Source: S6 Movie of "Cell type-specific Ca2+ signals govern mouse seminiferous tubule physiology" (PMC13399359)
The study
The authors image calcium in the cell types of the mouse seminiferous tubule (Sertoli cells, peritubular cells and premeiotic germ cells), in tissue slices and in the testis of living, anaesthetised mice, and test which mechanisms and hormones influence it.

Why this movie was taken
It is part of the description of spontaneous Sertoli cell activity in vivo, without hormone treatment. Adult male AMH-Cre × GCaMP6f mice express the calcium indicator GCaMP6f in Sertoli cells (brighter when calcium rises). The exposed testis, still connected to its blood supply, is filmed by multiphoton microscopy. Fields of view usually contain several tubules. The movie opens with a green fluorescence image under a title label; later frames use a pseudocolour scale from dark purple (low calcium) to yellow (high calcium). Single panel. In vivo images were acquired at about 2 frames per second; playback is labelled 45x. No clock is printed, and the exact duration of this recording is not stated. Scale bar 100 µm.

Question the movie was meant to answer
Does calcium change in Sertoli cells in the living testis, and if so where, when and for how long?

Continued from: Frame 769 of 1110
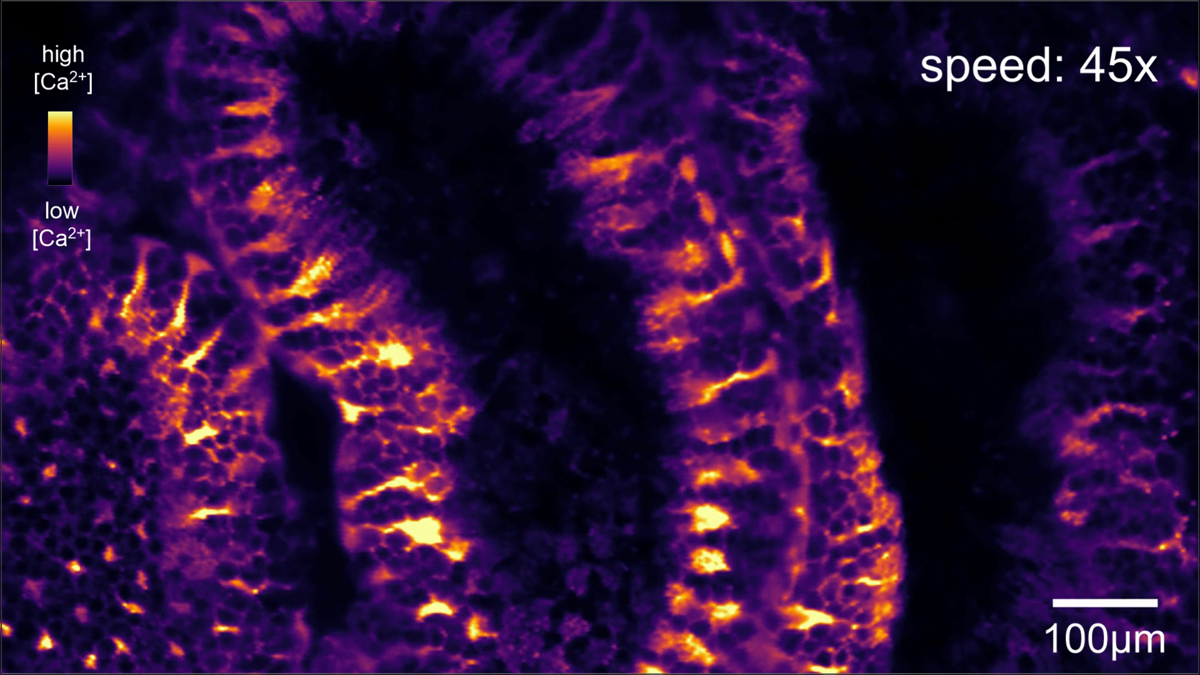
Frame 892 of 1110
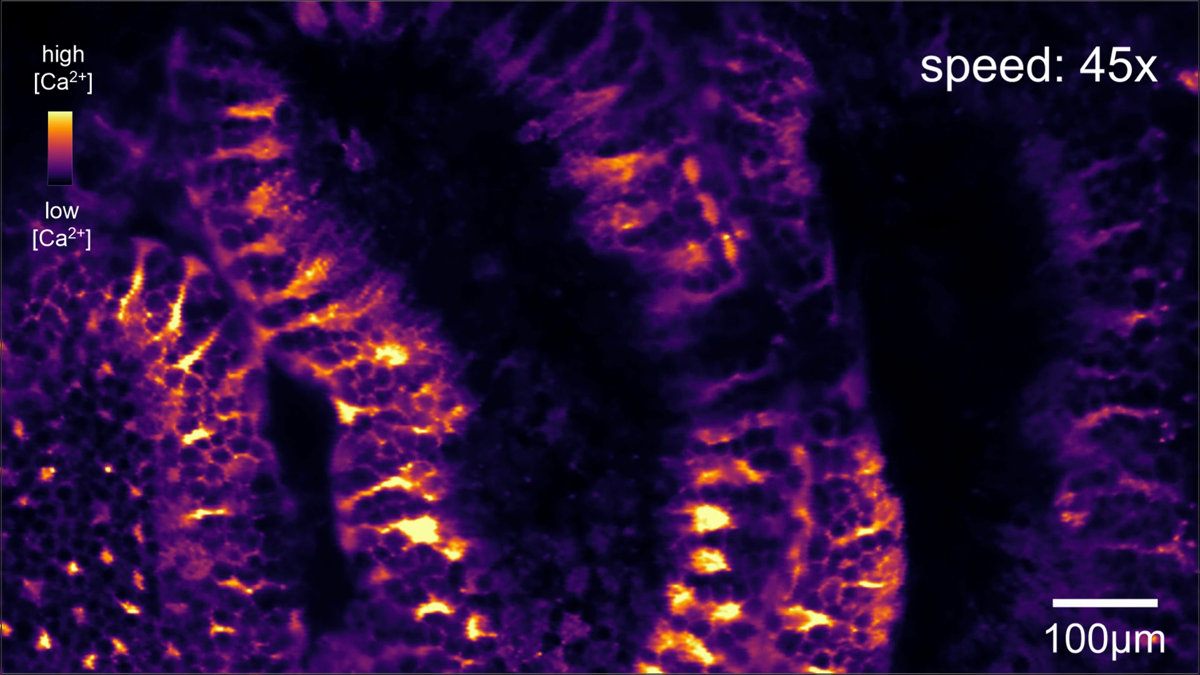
The brightest Sertoli cells hold their signal throughout, at the lumen in both middle-tubule walls and as scattered profiles in the tubule without a lumen. Played at 45x, the live stretch already probably covers 6–8 minutes, which strengthens the case for sustained calcium, though strong indicator expression could look the same. Part of the honeycomb tubule's far wall jerks toward its lumen late in the interval: the inner epithelium bulges about 14 µm within a few seconds and settles back in 10–15 seconds, while bright dots near the base barely move. This is probably a peritubular contraction; in living mouse testis such contractions occur spontaneously in essentially all tubules (PMC7840184).

Soon afterwards, signal collapses in a block of epithelium where the middle and honeycomb tubules touch. It fades first at the honeycomb tubule's lumen edge and then across both walls, falling by half or more in about 20 seconds. Most cells keep their outlines as they fade and have slid by only about 2 µm, so calcium could be falling. A shared fall would have to cross two basement membranes and the peritubular layers, however, and even the dim haze between processes darkens, so blocked light or a small change of section remains possible.

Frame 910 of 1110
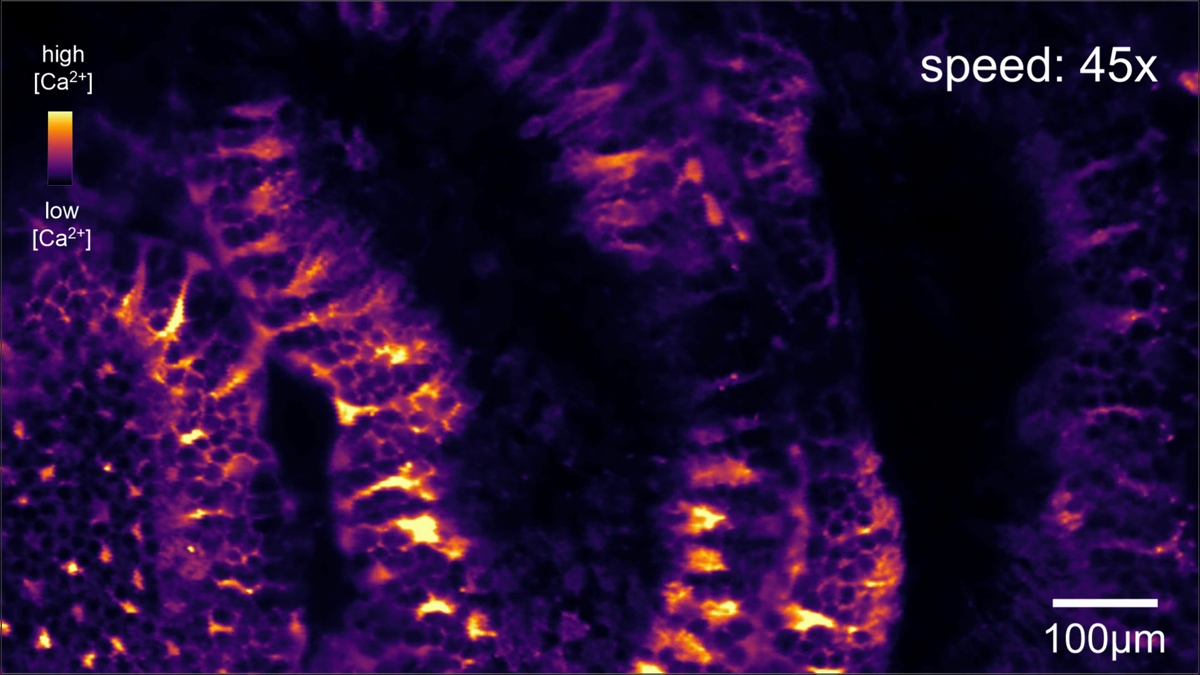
The low-signal zone where the middle and honeycomb tubules touch does not recover and spreads slightly. Sertoli profiles just above it, bright a moment ago, fade gradually, so the sparing I described there was only temporary. Fine dots sharpen along a dim Sertoli process inside the zone; they may be autofluorescent granules or thin pieces of process entering focus. Light still reaches at least that spot, which makes blocked light a poor explanation. The tissue is also moving: the middle tubule's far wall slides about 5 µm sideways as it dims. Sliding within the plane would not itself dim a cell, so either calcium is falling or the section is also shifting in depth.

Movement also affects other regions. Near the branched cell, one limb loses signal while its neighbour stays bright and germ-cell gaps around them rearrange; at the far end of the middle tubule, a luminal column dims late. These losses therefore cannot safely be counted as the end of calcium events. The brightest luminal cells of the middle tubule persist, slightly reshaped, still consistent with sustained calcium or strong indicator expression.

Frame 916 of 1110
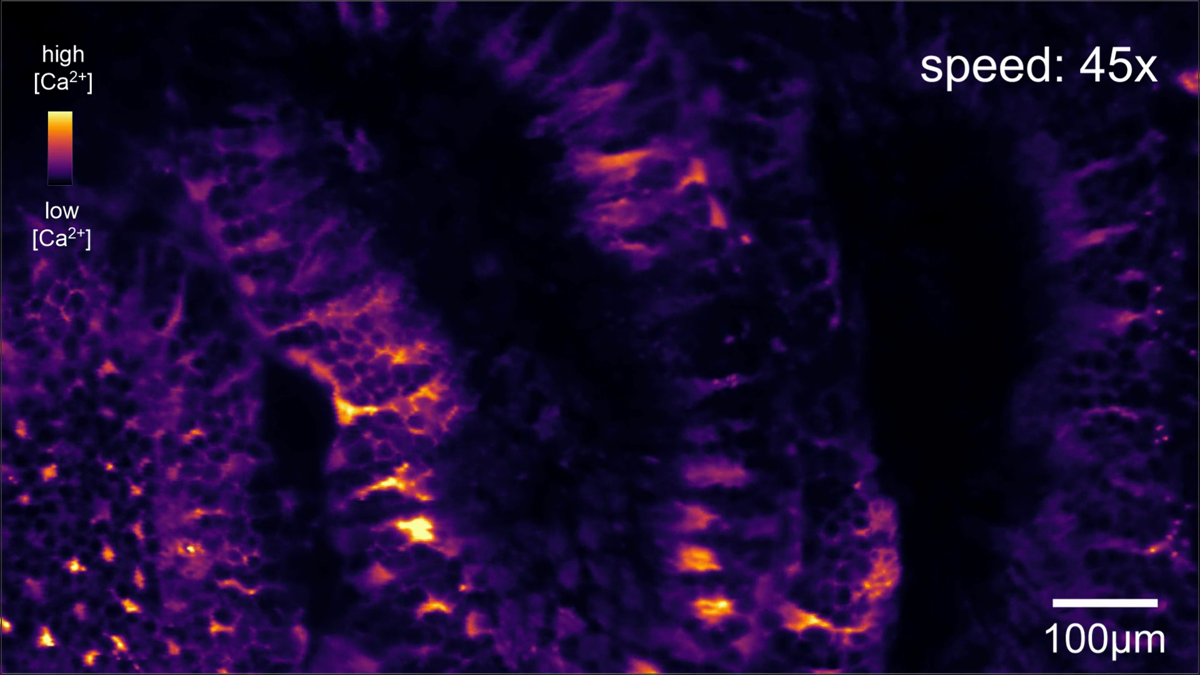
Sertoli cells in all three tubules lose signal together over what is probably only seconds of real time, so this is unlikely to be a set of individual calcium events ending. Around the branched cell, one limb disappears first, then its neighbour thins to a faint remnant, and the columns at the nearby end of the middle tubule fade with them. The dim zone also extends down both walls where the middle and honeycomb tubules touch. Meanwhile, fine dots sharpen in the honeycomb tubule's far wall. Loss of some processes as other detail comes into focus favours tissue moving through the optical plane over simple shading, although calcium could also be falling in some cells.

The column at the interstitial pocket keeps its bright foot, and the brightest luminal cell below it stays high, as do many patches in the tubule without a lumen. Across the middle tubule's lumen, however, some bright cells dim, so continuous high calcium can no longer be followed equally in both walls.

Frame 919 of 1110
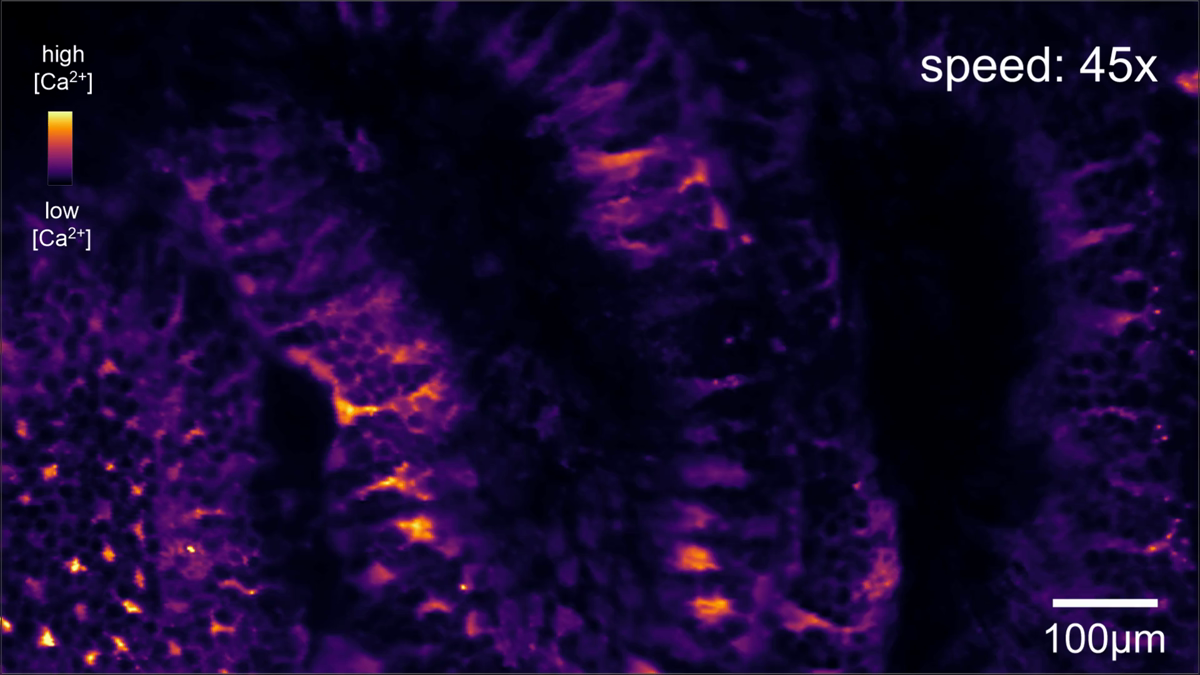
The Sertoli cells keep losing signal together, and the loss now reaches the brightest luminal cell of the middle tubule, which the last note described as staying high. It falls from the top of the scale to an intermediate level but keeps its outline. Its branched neighbour dims too, and across the lumen one compact cell loses about half its signal, also without changing shape. A cell that fades within a fixed outline is more likely losing calcium than leaving the plane.

The tissue is nevertheless moving. The middle tubule's far wall slides a further 2–3 µm, faint profiles become slightly clearer at the lumen edge and within the lumen, and a small dot there sharpens. Where the branched cell stood, its remnant has almost gone and a dark cleft, probably interstitium, opens between the two tubules; that loss could be a change of section. Calcium decline and movement therefore seem to occur together, and a shift in depth could still exaggerate the fall. Several compact profiles in the tubule without a lumen stay bright, so sustained calcium remains plausible there.

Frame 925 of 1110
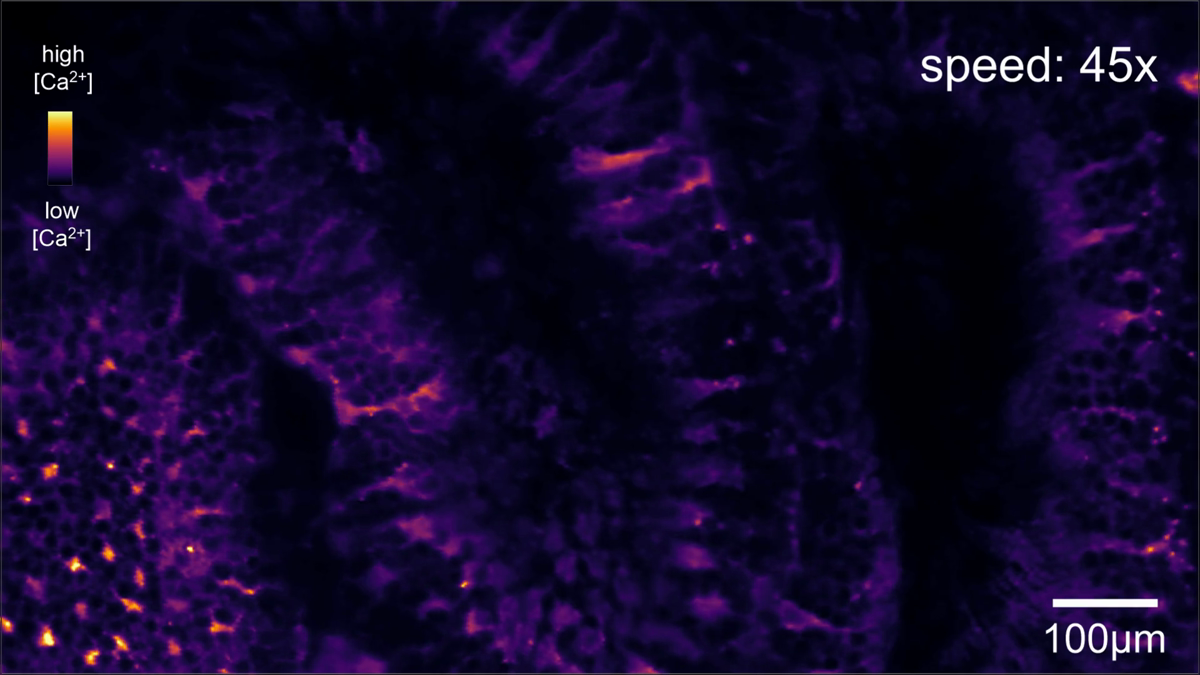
The brightest Sertoli cells in both walls of the middle tubule keep losing signal, and calcium clearance now looks more likely than movement. Over probably about ten seconds, the compact luminal cells on both sides of the lumen fade to dim profiles, the drop steepest at first. They keep their outlines, although the far wall slides another 2 µm or so; sliding of that size within the plane would not dim a cell. The column at the interstitial pocket dims at its foot, and the honeycomb's strong mesh largely disappears, losing its pattern as well, so a change of section may add to the loss there. The small bright dots persist, so simple shading is unlikely; I earlier took their sharpening as movement, but calcium-independent granules would also stand out as the cytoplasm around them dims.

The tubule without a lumen keeps its bright profiles, and one upper column of the middle tubule stays fairly high, so the fall is regional. Gap junctions could coordinate cells within a wall but cannot link separate tubules; a shared vascular or mechanical cue is possible, and the tissue movement under way would fit the latter. A focus shift still cannot be excluded.

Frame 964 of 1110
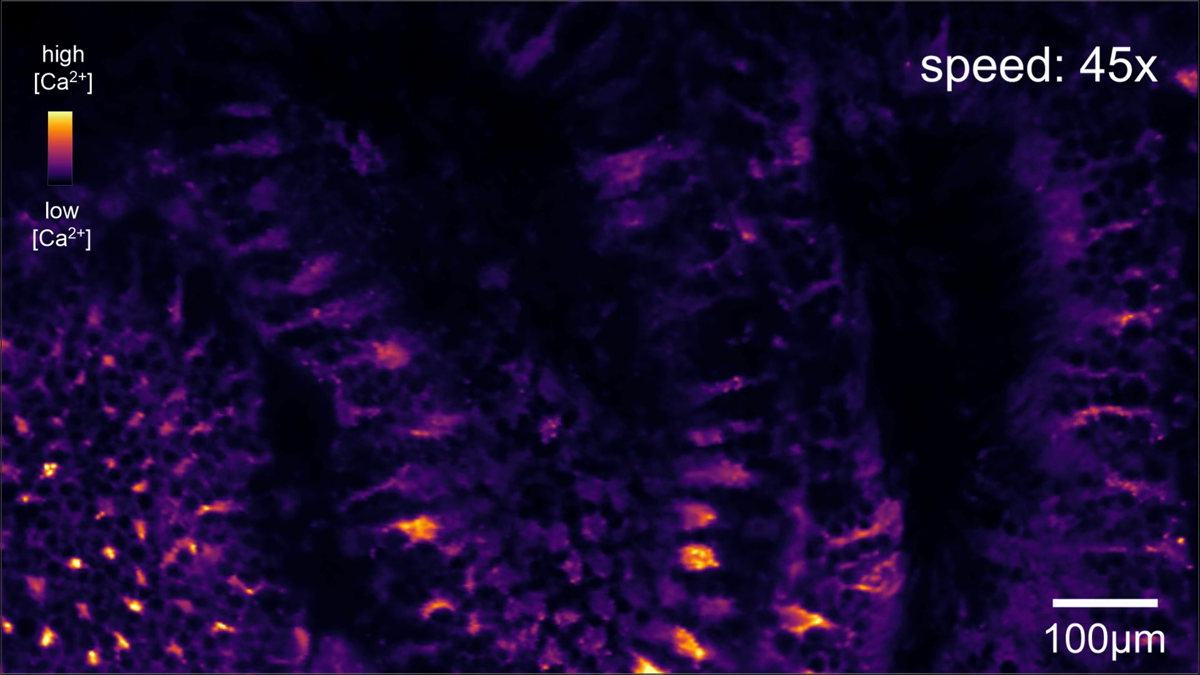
Sertoli cells first keep losing signal, then regain it in two tubules at nearly the same time. The column at the interstitial pocket drops early and does not return, while the upper column of the middle tubule fades more gradually. Later, compact luminal cells low in both walls of the middle tubule brighten, steeply at the end, and mesh beside the honeycomb tubule's lumen reappears with them. The compact cells roughly double or triple their signal within about half a minute while keeping nearly the same outline, and profiles in the lumen beside them hold an almost steady brightness. Calcium rising again in the same cells explains this better than a changing section or a change of light.

Movement contributes as well: the far wall slides back by about 4 µm, so it has not returned fully to where it was. The pattern is not simply restored. The upper column returns as a broader, ragged luminal patch, and a new patch appears near the pocket column; these changed shapes do fit a new section. The tubule without a lumen keeps most bright profiles, still consistent with sustained calcium or strong indicator expression.

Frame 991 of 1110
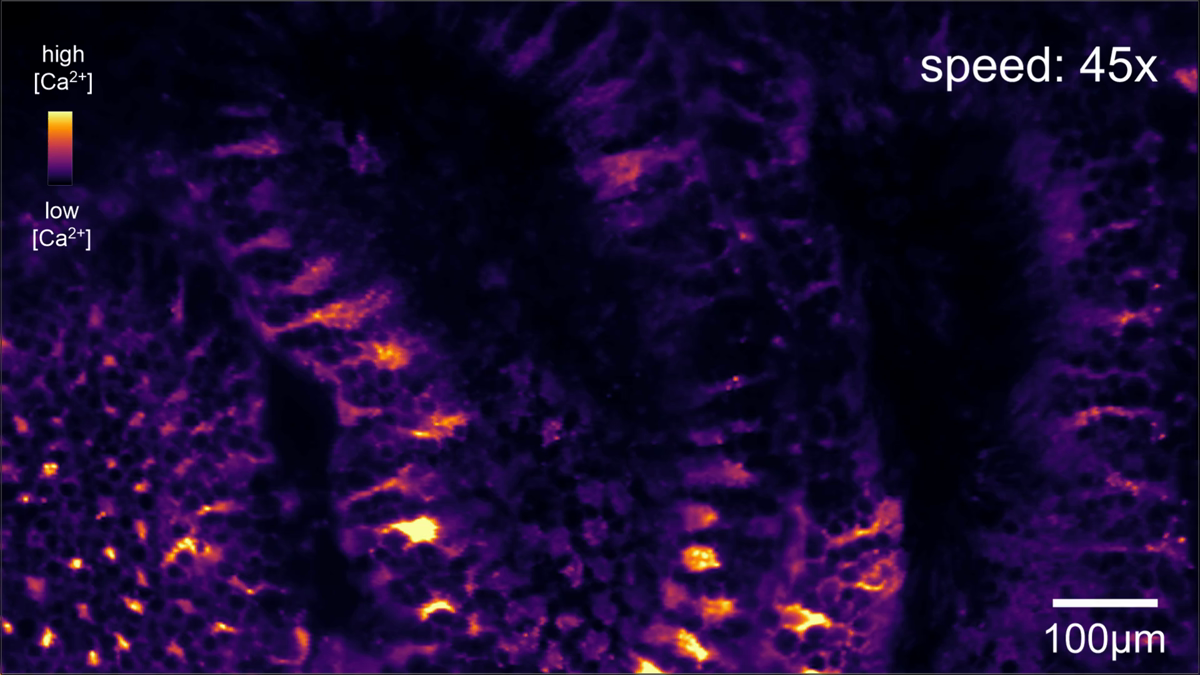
Sertoli cells along one wall of the middle tubule, beside the interstitial pocket, regain signal one after another, and here calcium is probably contributing. The compact luminal cell climbs first and within the early part of the interval reaches the top of the scale, where any further rise would be hidden. The columns toward the upper end of that wall brighten more slowly, and one is still rising at the end along its whole length, from basement membrane to lumen. They keep their positions and germ-cell gaps, and neighbours differ in timing, as expected if each cell sets its own calcium.

Movement is not excluded: the wall's basal edge and a foot at the pocket sharpen too, and thin columns become clearer at the far end of the tubule. That foot is probably the pocket column I said did not return. The opposite wall is mostly steady apart from one small luminal profile that brightens, and the tubule without a lumen keeps most bright profiles, so the recovery is largely confined to one wall.

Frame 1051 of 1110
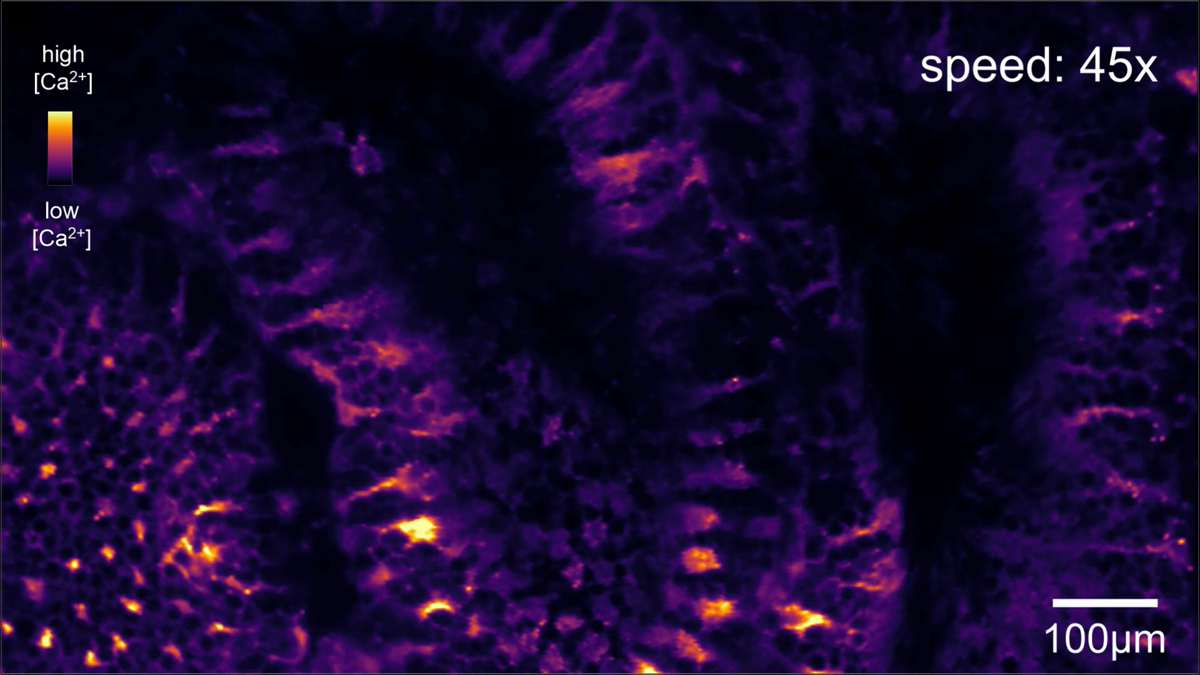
Sertoli cells beside the interstitial pocket hold their regained signal for most of the interval, then the upper columns of that wall fade together near the end, and calcium is probably falling in them. One luminal profile comes to look like mesh around germ cells, but the columns largely keep their outlines and the tissue moves by no more than about 2 µm. The compact luminal cell stays at the top of the scale, though its saturated area shrinks. Luminal cells in the opposite wall and the honeycomb's bright mesh also dim, while patches at the far end of the middle tubule brighten.

Dimming shared by separate epithelia still leaves room for a small shift in depth, but the profiles within the lumen keep their brightness, which argues against a loss of light. More local is a branched Sertoli profile across the pocket, in the tubule without a lumen: its compact lower part brightens gradually while germ-cell gaps around it hardly move. Calcium is probably rising there, while most other bright profiles in that tubule persist.

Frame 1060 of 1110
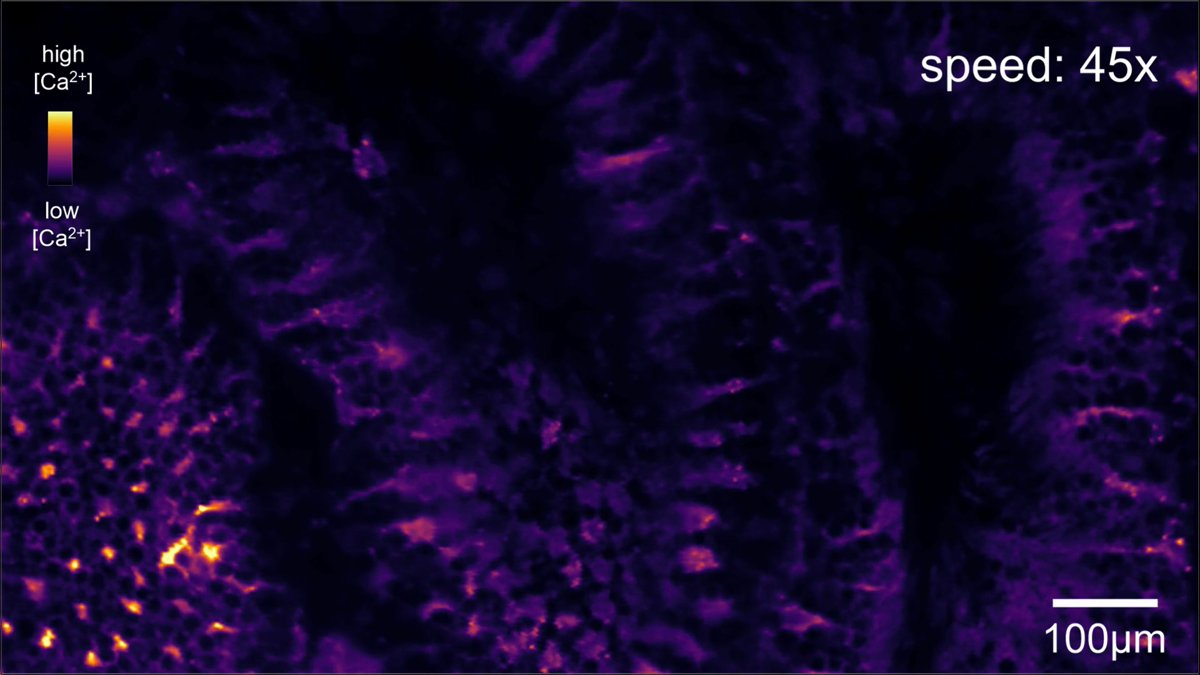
Sertoli cells in the middle and honeycomb tubules lose signal together again, while one cell in the tubule without a lumen rises: its branched profile steps to the top of the scale at the start of the interval, mainly along one limb, and stays there. Neighbouring bright profiles and germ-cell gaps hardly change, so a local calcium rise is the best explanation, with a small change of section still possible.

In the middle tubule, the compact luminal cell falls to an intermediate level, fastest early and then slowly, in step with cells across the lumen and the honeycomb's bright mesh. These cells lose roughly a quarter to more than half of their signal within about 15 seconds, yet largely keep their outlines and move by only about 2 µm, while profiles in the lumen stay as bright as before. Falling calcium is therefore likelier than a new section, although fading of granule contrast suggests a slight shift in depth too. The indicator may stretch the fade: in a cultured cell line GCaMP6f fluorescence took about 9 seconds to halve after a calcium response, against about 2 seconds for a faster variant (PMC5138832). Because two separate tubules fall together while the third rises locally, a regional cue shared by neighbours is possible, but nothing here identifies it.

